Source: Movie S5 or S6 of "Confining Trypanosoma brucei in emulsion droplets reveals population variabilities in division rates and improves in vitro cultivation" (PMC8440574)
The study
The authors enclose single bloodstream-form T. b. brucei (strain 427 90-13) in water-in-oil droplets of 0.2, 0.5 or 2 nL, incubate them at 37 °C in a sealed chamber that holds the droplets in a monolayer, and count the cells in individual droplets over time.

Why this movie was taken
It is one of a series for each droplet size at 0, 24 and 48 h of incubation. Both candidates show 0.5 nL droplets, S5 at 24 h and S6 at 48 h; the exact time is unsure. Single grey-scale, transmitted-light view through a x10 objective; no fluorescent marker. The round outlines are droplets of culture medium in fluorinated oil. Droplets were loaded at an average of 0.175 cells each, so most started empty. The authors score a cell as alive if it moves and as dead if it does not move over 2–3 min; dead cells appear as faint traces of debris. Frame interval and scale are not given; no clock or scale bar is visible.

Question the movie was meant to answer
After this incubation, which droplets contain trypanosomes, how many, and are they moving?

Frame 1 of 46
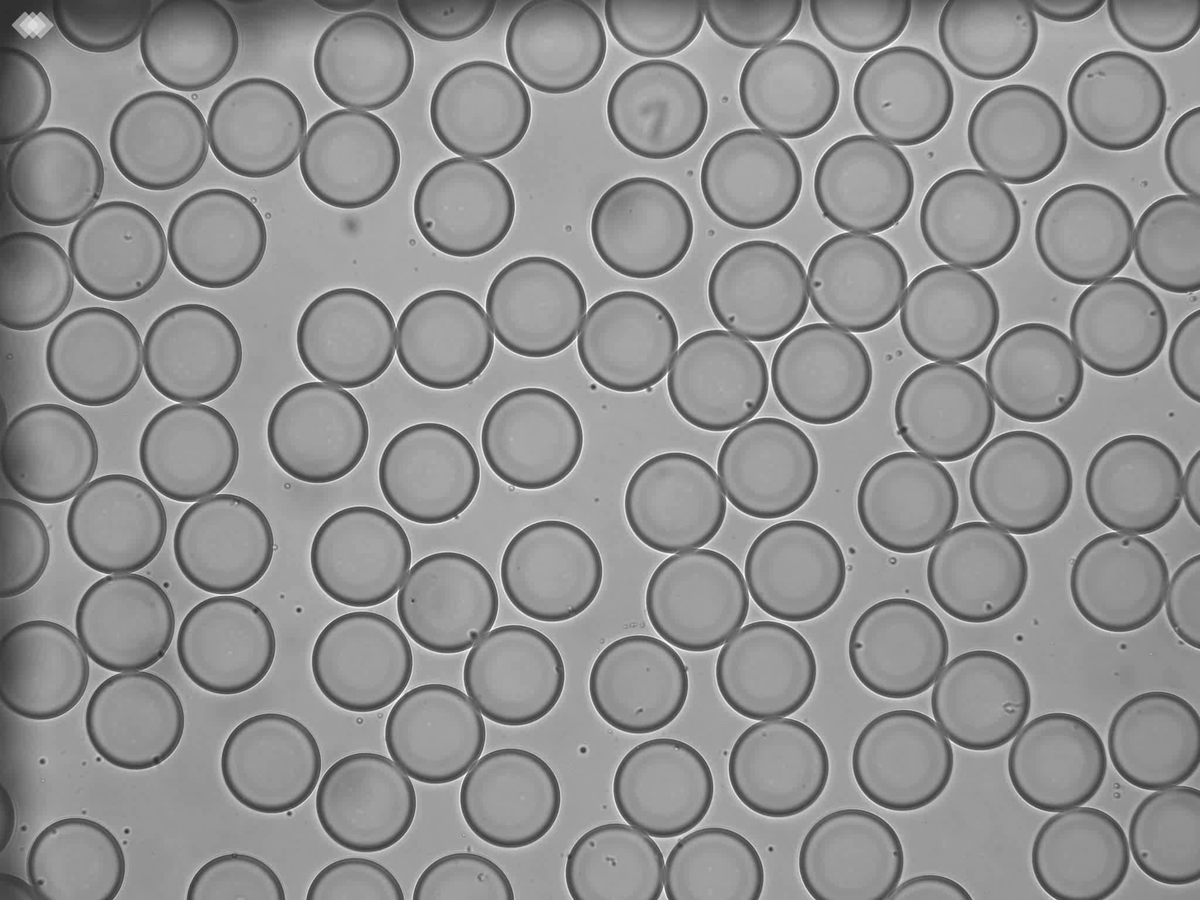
Each droplet is a closed culture of about half a nanolitre, in which a founding trypanosome and any daughters share a fixed supply of nutrients and accumulate their own waste. Bloodstream-form *T. brucei* is a slender cell, roughly 20 µm long, that swims by beating a flagellum attached along its body. In culture it lives mainly on glycolysis, excreting mostly pyruvate, and this strain doubles in about 7 h on glucose medium (PMC6245841). One cell in 0.5 nL already equals about two million per millilitre, near the ceiling of bulk culture, so the experiment probes how long a lineage can grow and swim in such confinement.

If loading was random, about 84% of droplets began empty and most of the others received one cell. The frame fits that: of roughly a hundred droplets in view, most are clear inside, and about ten hold a short rod, a hook or a dark dot of plausible cell size. The lower-right droplet holds two linked strokes. No droplet is crowded. Companion movies of this same group of droplets show several swimming cells per occupied droplet in one, and mostly still bodies in another, so this scene is probably the start of incubation rather than 24 or 48 h. Round specks may be particles, but a trypanosome seen end-on also looks like a dot; the blurred streak in an upper-central droplet is probably inert. Flagellar motility in later frames must decide which marks are living.

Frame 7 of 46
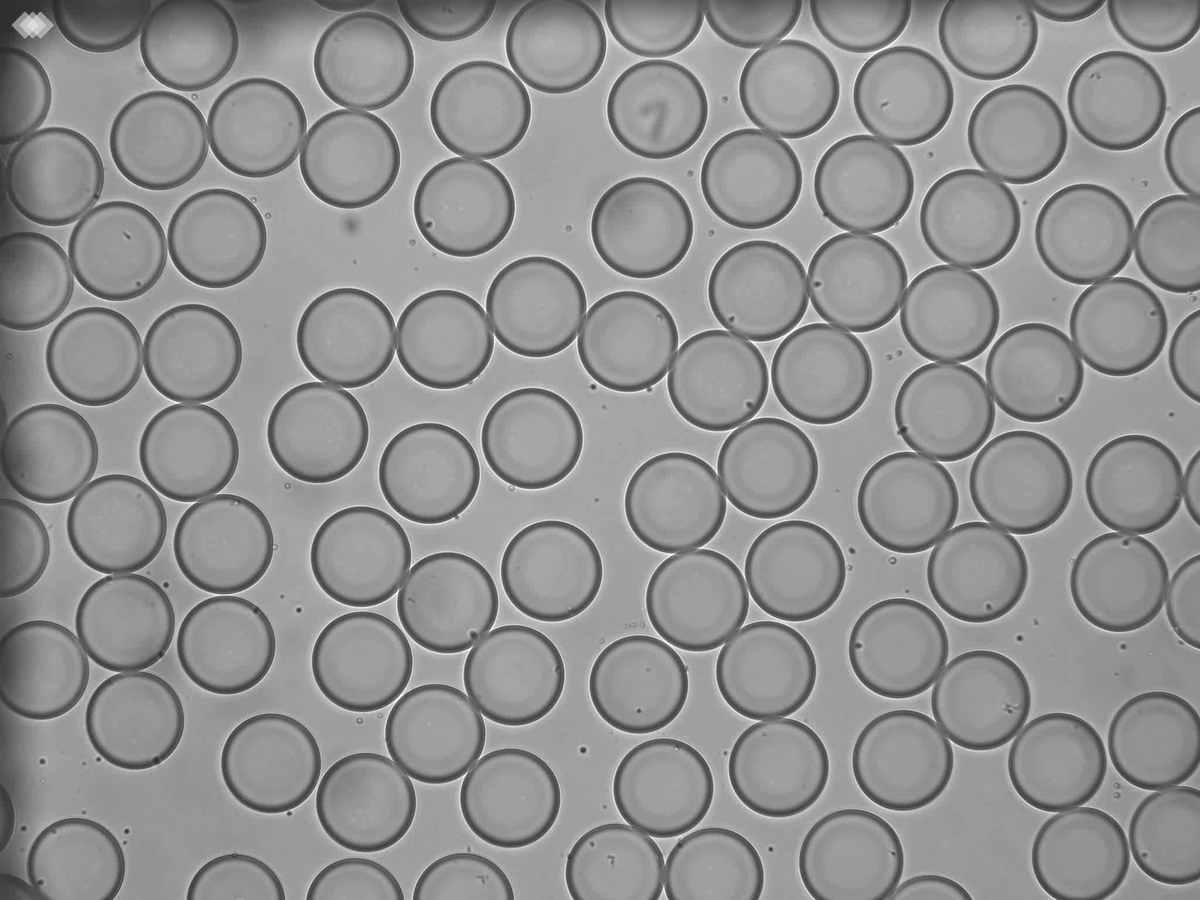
Living trypanosomes occupy several droplets, because cell-sized marks change outline at almost every step while specks in the oil and at the rims keep theirs. In the left-hand group, the cell in the droplet with a dark speck at its lower rim alternates between a small hook and a slanted rod. In the middle bottom-edge droplet a bent cell kinks and refolds. In a far upper-right droplet two dark marks near the upper rim approach and turn about each other, either parts of one rolling cell or two cells. A beating flagellum that bends and rolls a slender body would explain all of these; passive rotation of a rigid particle would not produce the bending.

Smaller marks also prove to be flexible. A dot just inside the left rim of a centre-left droplet opens into a short, wavy form, and one near the lower edge of a lower-central droplet shortens from a rod to a dot, as a cell does when it tips end-on. In the lower-right droplet the two strokes bend against each other. The streak in the upper-central droplet stays fixed, which argues against an active clump. Most droplets show no cell, as sparse loading predicts.

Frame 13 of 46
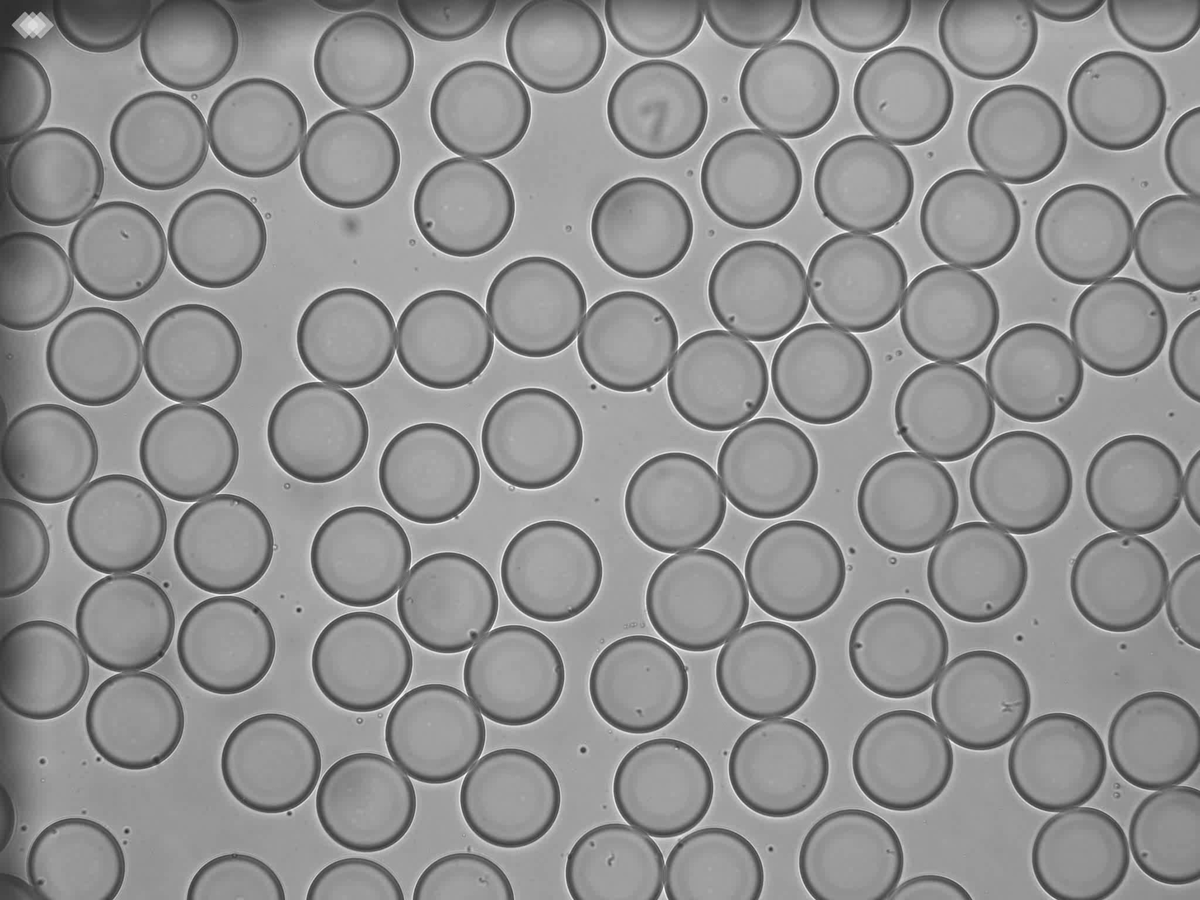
The trypanosomes continue to bend and roll in place, and more droplets can now be called occupied. In the upper-right droplet the cell goes from a bent mark to a slanted rod, lies flatter, then tips up steeply, while nearby rim specks keep their shape. In the central chain, the mark at the upper-right rim of its droplet darkens and extends inward. In the centre-left droplet the dot opens into a loop, and in a droplet near the bottom edge, right of centre, a mark that began against the rim peels inward and keeps changing shape. Flagellar beating explains these changes.

None of these cells crosses its droplet. In thin culture medium only about a quarter of bloodstream forms swim persistently, and the rest tumble with frequent beat reversals (PMC3499580), so turning with little travel is expected; contact with the droplet surface may add to it.

In the lower-right droplet the two strokes cross and form a branched figure, so they could be two cells or a pair still joined after division. The middle bottom-edge cell straightens into a long rod and then twists into an S, reaching about 18 µm if the droplets are spheres. The upper-central streak remains unchanged, and no droplet is crowded.

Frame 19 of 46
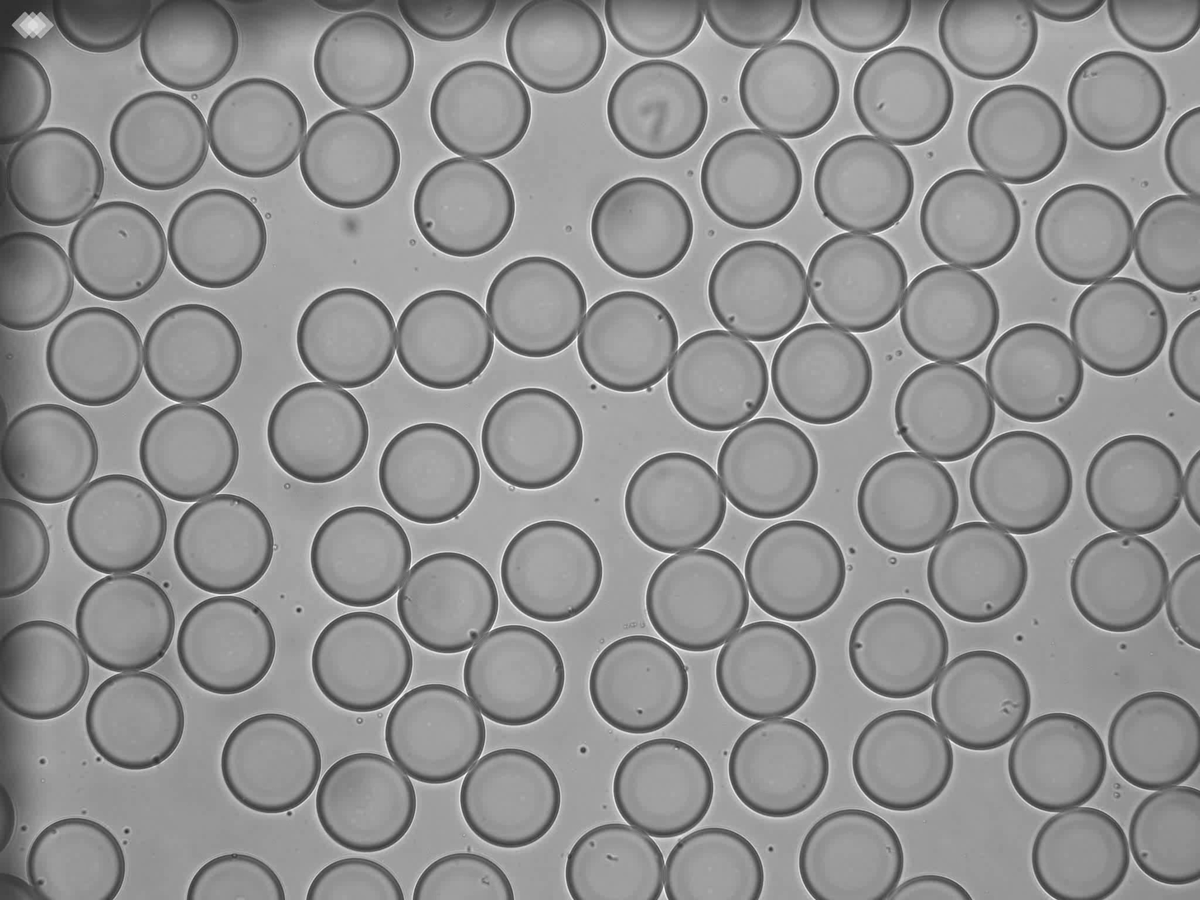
In the lower-right droplet the branched figure resolves into two bodies: a longer, wavy one reaching the rim and a shorter one beside it. The shorter one rounds to a dot, as a cell does when it points end-on, and then reopens into a rod, with a clear gap from its neighbour. This favours two trypanosomes, either loaded together or sisters from a recent division, although a thin link out of focus cannot be excluded.

Elsewhere the cells keep changing posture, as beating flagella would make them. The left-hand cell swings from a slanted rod to nearly upright, hooks, and returns to a slant, so the similar start and end outlines hide active movement. The twisted cell in the middle bottom-edge droplet shortens, turns and lies flatter, and the upper-right cell tilts back and forth. In the centre-left droplet the cell turns and bends as it edges towards the left rim.

These changes do not show division or death. The other left and lower-left droplets show no cell, consistent with their having started empty, and the upper-central streak keeps its form, still favouring inert material.

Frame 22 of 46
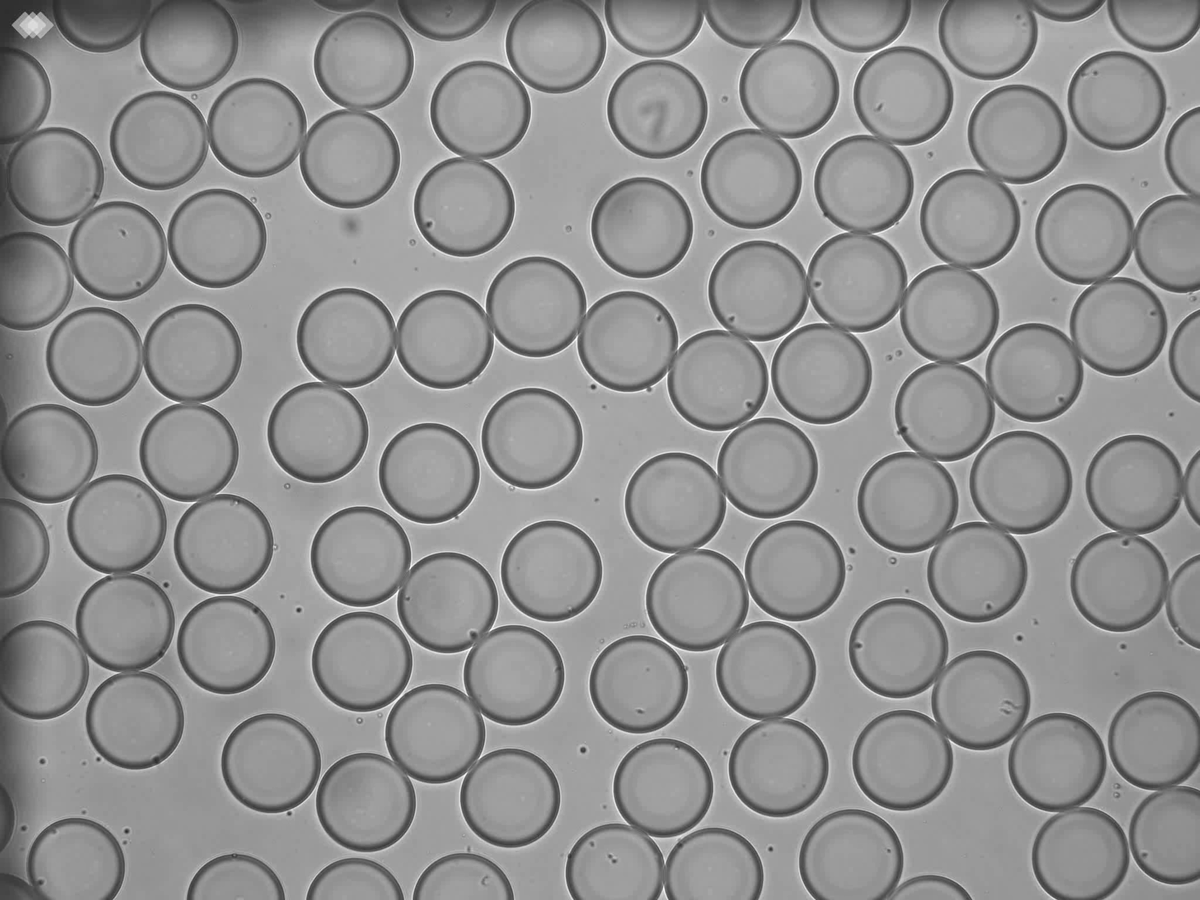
The trypanosomes in the occupied droplets are still beating, because their outlines keep changing and some changes reverse. In the lower-right droplet the two bodies stay apart, the longer one arching and the shorter one lengthening beside it. They bend differently in the same frames, as two independently beating cells would, so two cells is now the better reading.

The middle bottom-edge cell shrinks to a compact, two-lobed mark, as a slender body would when partly end-on or folded. The upper-right cell swings from slanted to nearly upright and back without leaving its place. The left-hand cell steepens and bends, and the dot in the lower-central droplet has opened into a short rod, which marks it as a cell seen mostly end-on rather than a particle. The centre-left cell opens and closes a small loop near its rim.

Other specks at the rims keep their shape, as inert particles would, and the upper-central streak is unchanged. No cell crosses its droplet, so the beating gives reorientation more than travel, whether from tumbling or from surface contact.

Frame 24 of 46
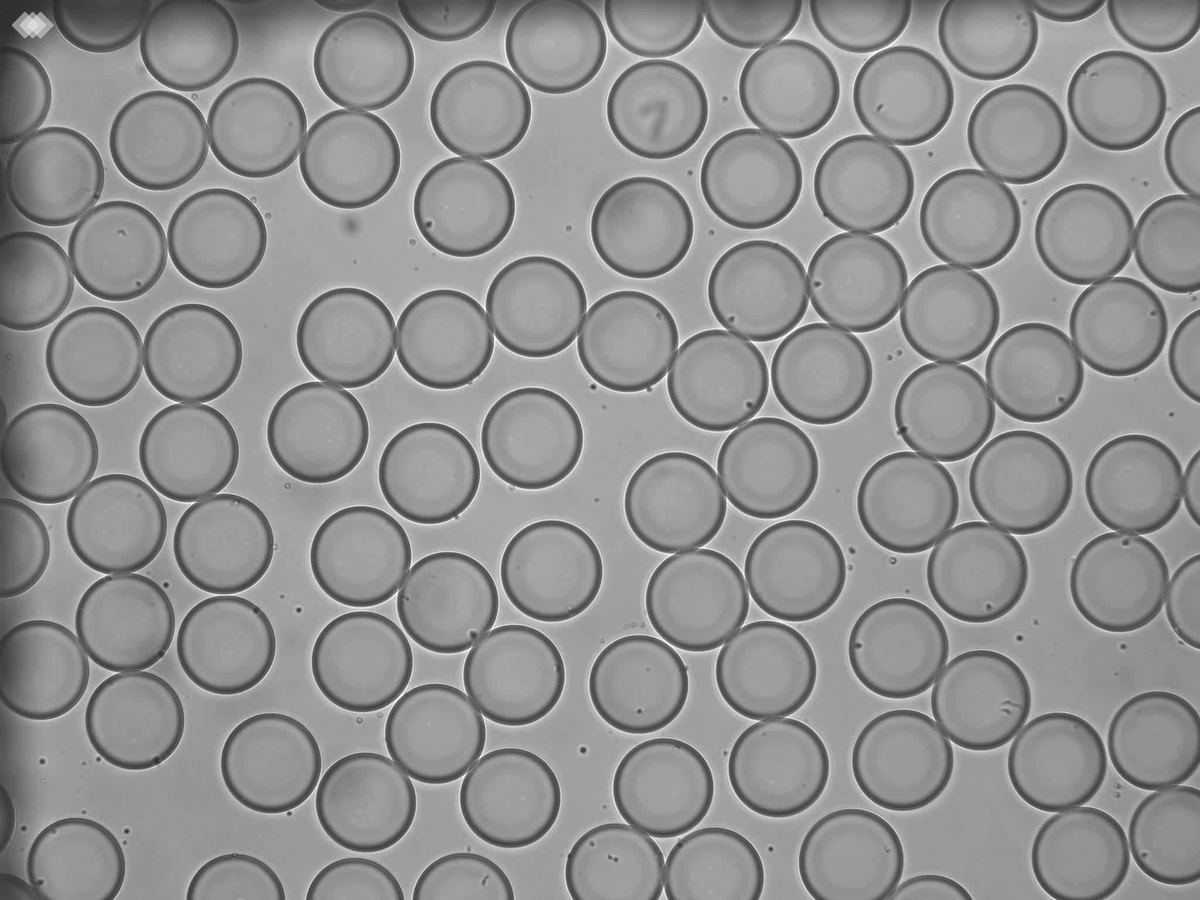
The trypanosome in the middle bottom-edge droplet folds into a compact, curled form and then opens into a slanted, two-lobed rod in nearly the same place. That reversal fits a flexible cell whose beating flagellum bends and rolls it, rather than a dead cell losing its shape. In the bottom-edge droplet farther left, a second cell straightens from a C into a slender rod. The left-hand cell goes the other way, from a bent mark to a small arch.

In the lower-right droplet the two bodies shift slightly against each other and keep their gap, as two close cells would. The upper-right cell flattens for one frame and then steepens again. The cell at the left rim of the centre-left droplet shows a compact head with a short trailing part, closer to the rim than before, so it is travelling slowly as well as bending. The lower-central cell closes back to a dot, as if tipping end-on. Most neighbouring droplets still show no cells.

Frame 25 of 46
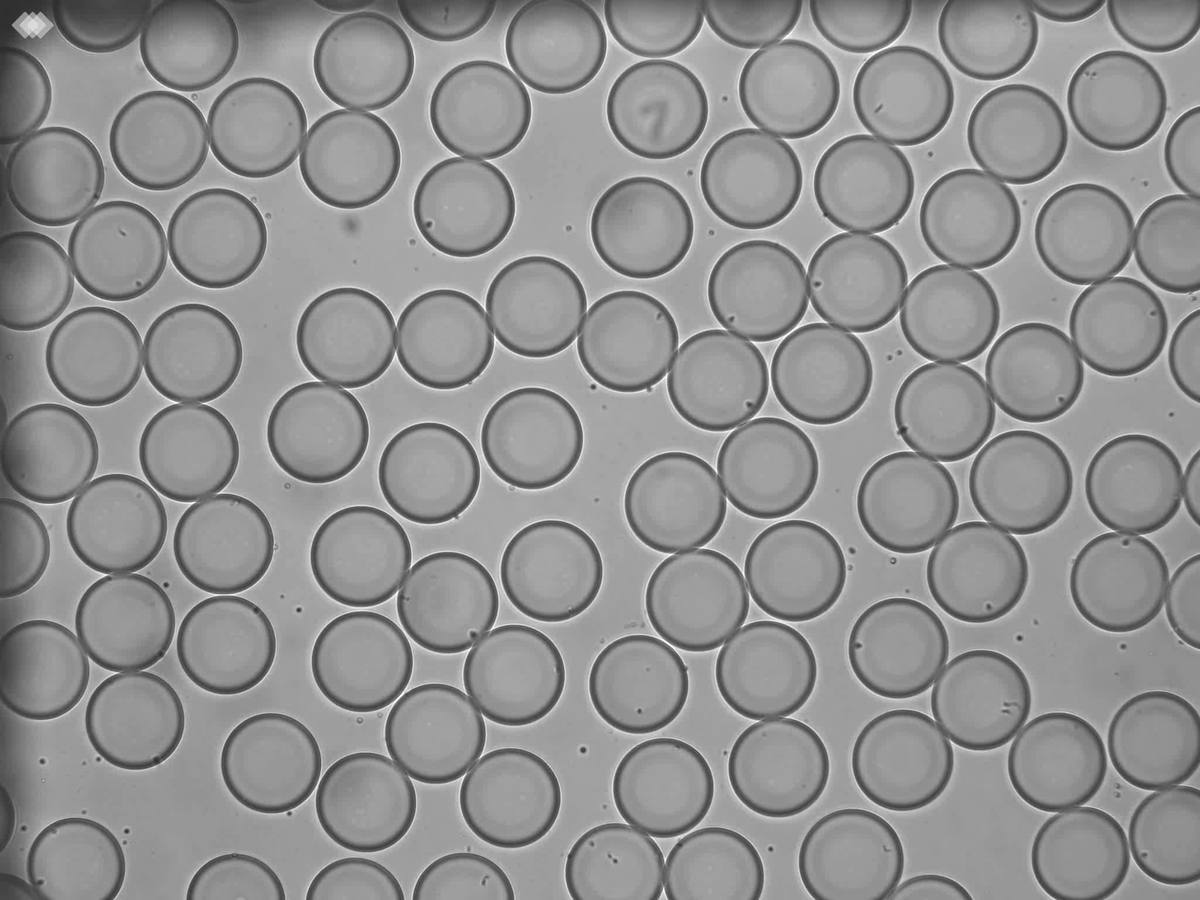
Over this single-frame step the living trypanosomes keep changing posture without obvious travel, as expected if flagellar beating bends and rolls each cell. The left-hand cell opens from a small arch back into a slanted rod, reversing its last change, while the speck at that droplet's lower rim holds its form. Repeated reversals like this make passive drift or breakdown of a dead cell very unlikely.

In the lower-right droplet the shorter body swings flatter and the longer one bends down at its rim end. They move differently and stay apart, which supports two cells, perhaps daughters of one founder; whether they are still joined out of focus cannot be seen.

The middle bottom-edge cell turns slightly and the upper-right cell lengthens a little along the same slant. In the droplet cut by the top edge, two dark marks in line form a rod. They have turned about each other since the start while nearby specks did not, so this droplet probably holds a living cell too, blurred and partly out of view.

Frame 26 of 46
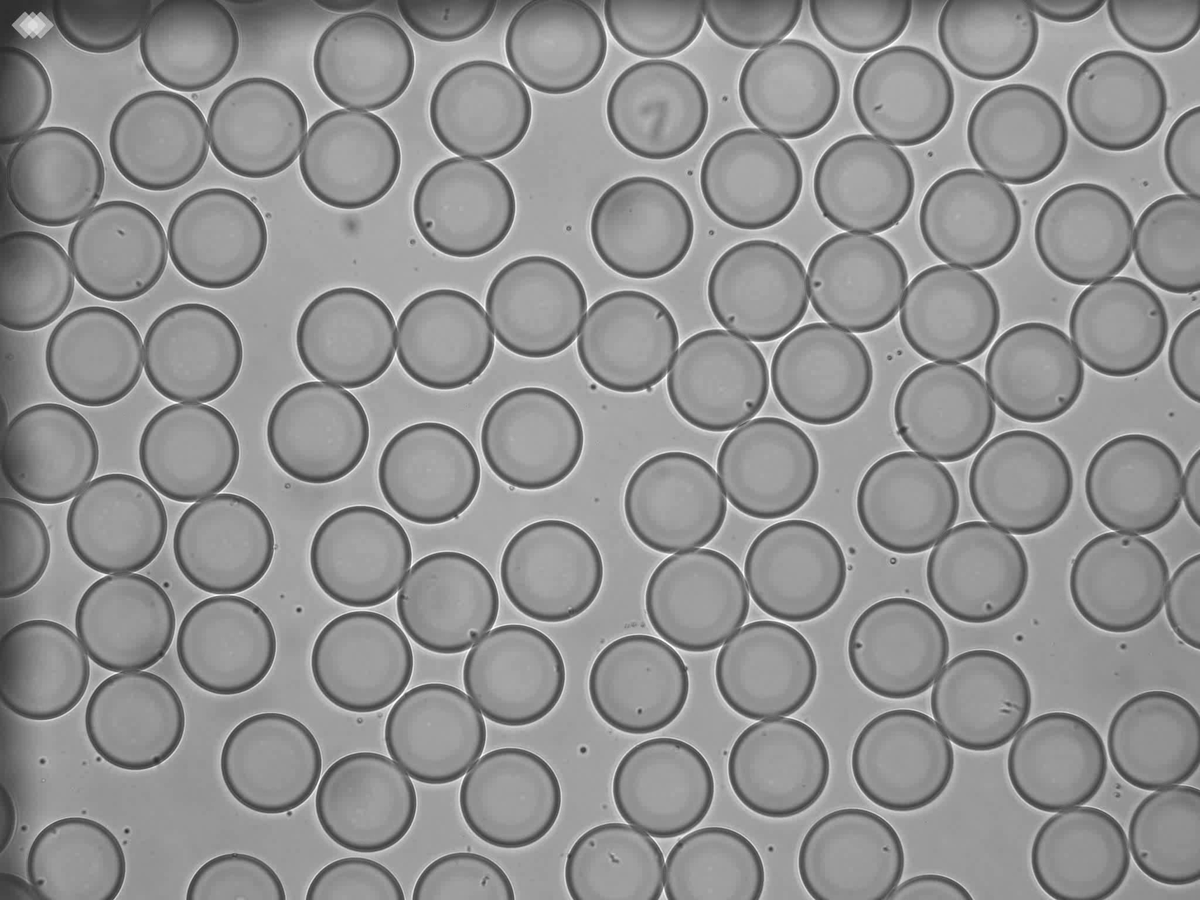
The living trypanosomes keep bending, and this single step shows it in several droplets at once. The upper-right cell goes from a straight slanted rod to a shorter, flatter form at the same spot, and the left-hand cell shortens again after opening out one frame ago. Rim specks in neighbouring droplets hold their shape, so a field-wide shift or focus change is a poor explanation; flagellar beating that flexes and rolls each body fits better.

In the lower-right droplet the longer body straightens and slants back to the rim while the shorter one stays flat beside it. The bend in the longer one was therefore a passing posture, not a step in division, and the gap between the two persists. The middle bottom-edge cell becomes more kinked, and the cell in the central chain looks forked as it touches the rim, which supports a living cell there. No cell crosses its droplet, and the upper-central streak stays fixed.

